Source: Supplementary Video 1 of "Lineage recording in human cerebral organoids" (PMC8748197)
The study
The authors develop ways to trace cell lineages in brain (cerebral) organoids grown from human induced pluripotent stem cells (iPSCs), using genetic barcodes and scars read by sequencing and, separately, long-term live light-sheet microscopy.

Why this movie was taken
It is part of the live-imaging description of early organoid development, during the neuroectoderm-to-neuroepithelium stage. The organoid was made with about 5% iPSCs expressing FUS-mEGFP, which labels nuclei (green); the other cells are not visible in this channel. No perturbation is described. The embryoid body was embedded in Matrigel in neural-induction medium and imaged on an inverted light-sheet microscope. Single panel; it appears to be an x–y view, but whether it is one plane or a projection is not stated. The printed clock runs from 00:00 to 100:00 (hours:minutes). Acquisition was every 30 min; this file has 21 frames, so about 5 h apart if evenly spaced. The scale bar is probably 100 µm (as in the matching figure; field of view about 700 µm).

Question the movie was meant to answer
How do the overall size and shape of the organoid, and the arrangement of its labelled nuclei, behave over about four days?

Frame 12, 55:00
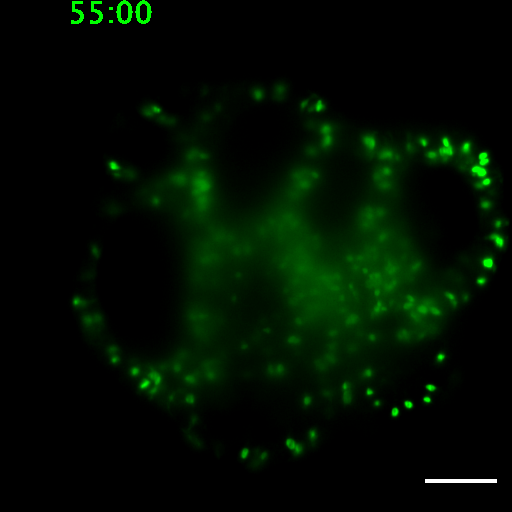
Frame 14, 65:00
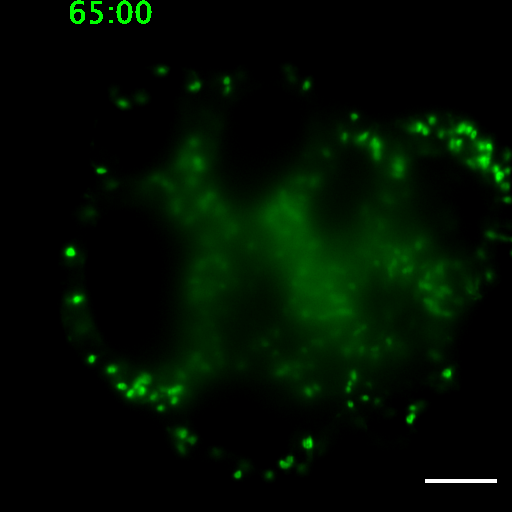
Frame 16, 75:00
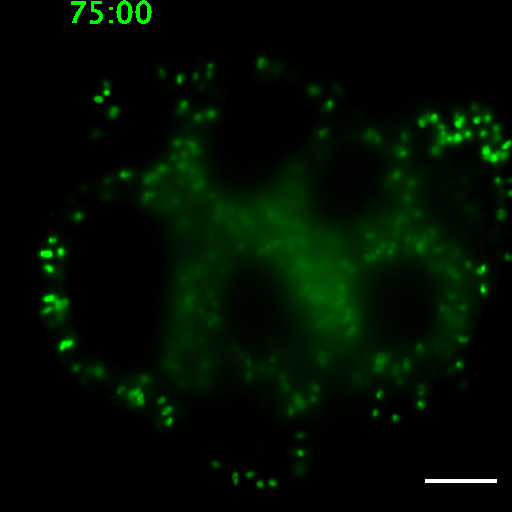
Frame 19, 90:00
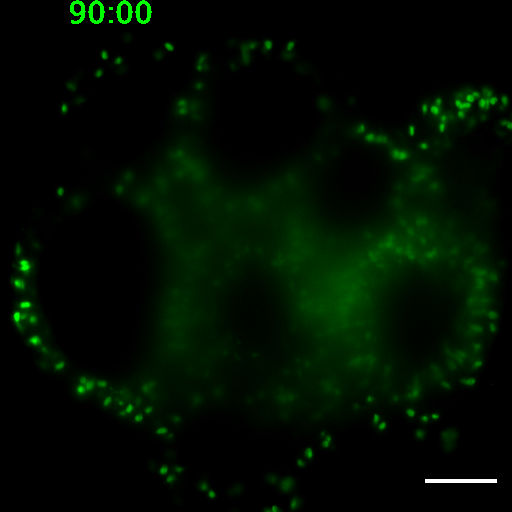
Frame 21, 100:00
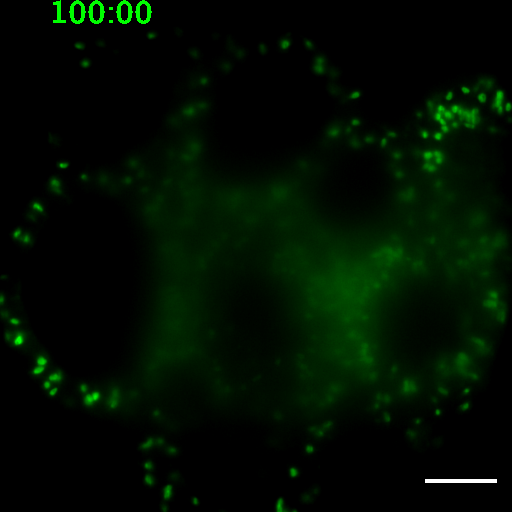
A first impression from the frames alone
Lobes of one organoid build different walls: near single-file around some cavities, several nuclei deep around others. Frames: from about 65:00 the lower and upper lobes are rimmed mostly by spaced, near single-file labelled nuclei (75:00, 85:00, 95:00). The chamber below the lateral lobe has elongated nuclei staggered across its wall (75:00-90:00), and the lateral lobe is crowded near its notch. The lower lobe expands quickly and leaves the field by 95:00, while the thick-walled chamber stays about 105 µm across. Known: thin-walled fluid cysts in brain organoids can be non-neural, whereas neuroepithelium is pseudostratified. Inference: lobes may differ in identity or mechanics, with thin walls yielding to fluid and thick walls resisting it. Sparse or uneven labelling and section angle could mimic this.

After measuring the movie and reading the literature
One chamber stands out; two-wall split fails
In one sparsely labelled brain organoid, the claimed split into thin-walled and thick-walled lobes fails when measured; only one chamber has nuclei scattered more deeply, and patchy labelling, slice position and blur could still account for that.

What could not be tested comes first: true wall thickness, cell identity and fluid pressure all need labels or volumes this movie lacks. It is one optical section of one organoid in which about 5% of cells glow, so a thin row of nuclei may be a thick wall with few labelled cells.

As this early brain tissue swells it becomes a cluster of fluid-filled lobes. The first reader saw two kinds of wall: near single-file in the lower and two upper lobes, several nuclei deep in the lateral lobe, the chamber beneath it and the long outer lumen. The eye does see something like this at 75-95 h. I measured how far labelled nuclei scatter in depth, which simulated walls show depends little on how many are labelled, in five of the six walls; the sixth is cut by the field edge.

The grouping fails. The long lumen, called thick, has the smallest scatter of the five on both measures. Neighbouring nuclei there differ by a median 10.7 µm, against 15.0 µm in the lower and upper-left lobes, although the lower lobe exceeds it in only three of five frames.

One chamber does stand out, and this counts against dismissing the whole finding. Its curve-based scatter is 20 µm against 9-13 µm, larger than all four others, and largest in four of five frames. In the neighbour test, 17.7 µm, it is separable from two of four walls, though higher than each in most frames. The fit there is poor, haze blurs its nuclei, and the scatter falls to 10 µm by 95 h. Slice angle alone would not do it. A real but ordinary difference is therefore nearly as likely as an optical one.

Patchy labelling probably creates the rest of the impression: the paper's 3D view at 88 h looks sparser over the upper and lower lobes (by eye). Clones stay with their lumen in this paper, which could make labelling patchy; that link is my inference.

The mechanical idea has mixed support. The lower tip outran the long lumen at 40-55 h (68 against 46 µm), but in the frames of the claim, 65-85 h, it lagged (40 against 58 µm). The identity idea is untested; day-15 organoids do contain some non-neural cells.

The paper shows these lobes without comparing walls in the passages read. The nearest work (PMC12390842) follows the same stage across matrix conditions.

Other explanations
1. The chamber wall really is thicker, as ordinary variation in pseudostratified tissue (about 38%). For: chamber counts above; shell geometry argues against slice angle. Against: 1 chamber in 1 organoid; not separable from lower or upper-left in the neighbour test; spread falls to 10 µm by 95 h; its elongated nuclei are not clearly radial (median 40 degrees from the normal, random 45; long lumen 24).
2. Different identity, thin lobes non-neural (about 6%). Untested: no marker. For: day-15 organoids contain endodermal, mesodermal and neural-crest cells. Weakly against: elongated nuclei in the thin lobes show no tendency to lie along the wall (medians 31, 35 and 44 degrees from the normal).
3. Thin walls yield to fluid, thick walls resist (about 6%). Untested: no pressure or stiffness. For: lower tip moved faster than the long-lumen edge at 40-55 h (68 against 46 µm). Against: the reverse at 65-85 h (40 against 58 µm), the frames of the claim; the flat-walled long lumen is not slower there. The chamber reaches the field edge.

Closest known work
Nearest: PMC12390842 (opened passages): light-sheet imaging of brain organoids through pseudostratified neuroepithelium formation, lumen expansion and fusion. Same system and stage; compares matrix conditions, and no lobe-by-lobe wall comparison appeared in the passages read. What would be left as new is only a true thickness difference between sibling lumens, unproven here.
PMC10776236 (opened passages): expanded neuroepithelial cysts in the standard protocol versus thin-membrane choroid-plexus-like cysts under high Matrigel; between conditions and later, with markers.
PMC10684874 (opened passages): measures neuroepithelium thickness across culture regimes; names multiple rosettes as a source of within-organoid heterogeneity.
PMC10646563 (opened passages): Matrigel gives elongated progenitors round large lumens.
PMC8054913 (abstract only): neuroepithelial cell-shape transition in ape organoids.

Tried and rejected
Raw-intensity detection missed blurred chamber nuclei and gave unstable fits with 3-5 nuclei; replaced by local-contrast detection. Threshold wall thickness rejected: no signal between labelled nuclei. First chamber-width measure locked on to background outside the organoid; redone. Nuclear orientation does not separate the lobes cleanly. Slice angle alone, tested against my own reading: a 35 µm shell of 90 µm radius cut 40 µm off centre thickens only to 43 µm while its lumen shrinks to 75 µm, smaller than the chamber seen. Label density in the 3D projection was judged by eye, not counted. The lateral lobe was not measured.

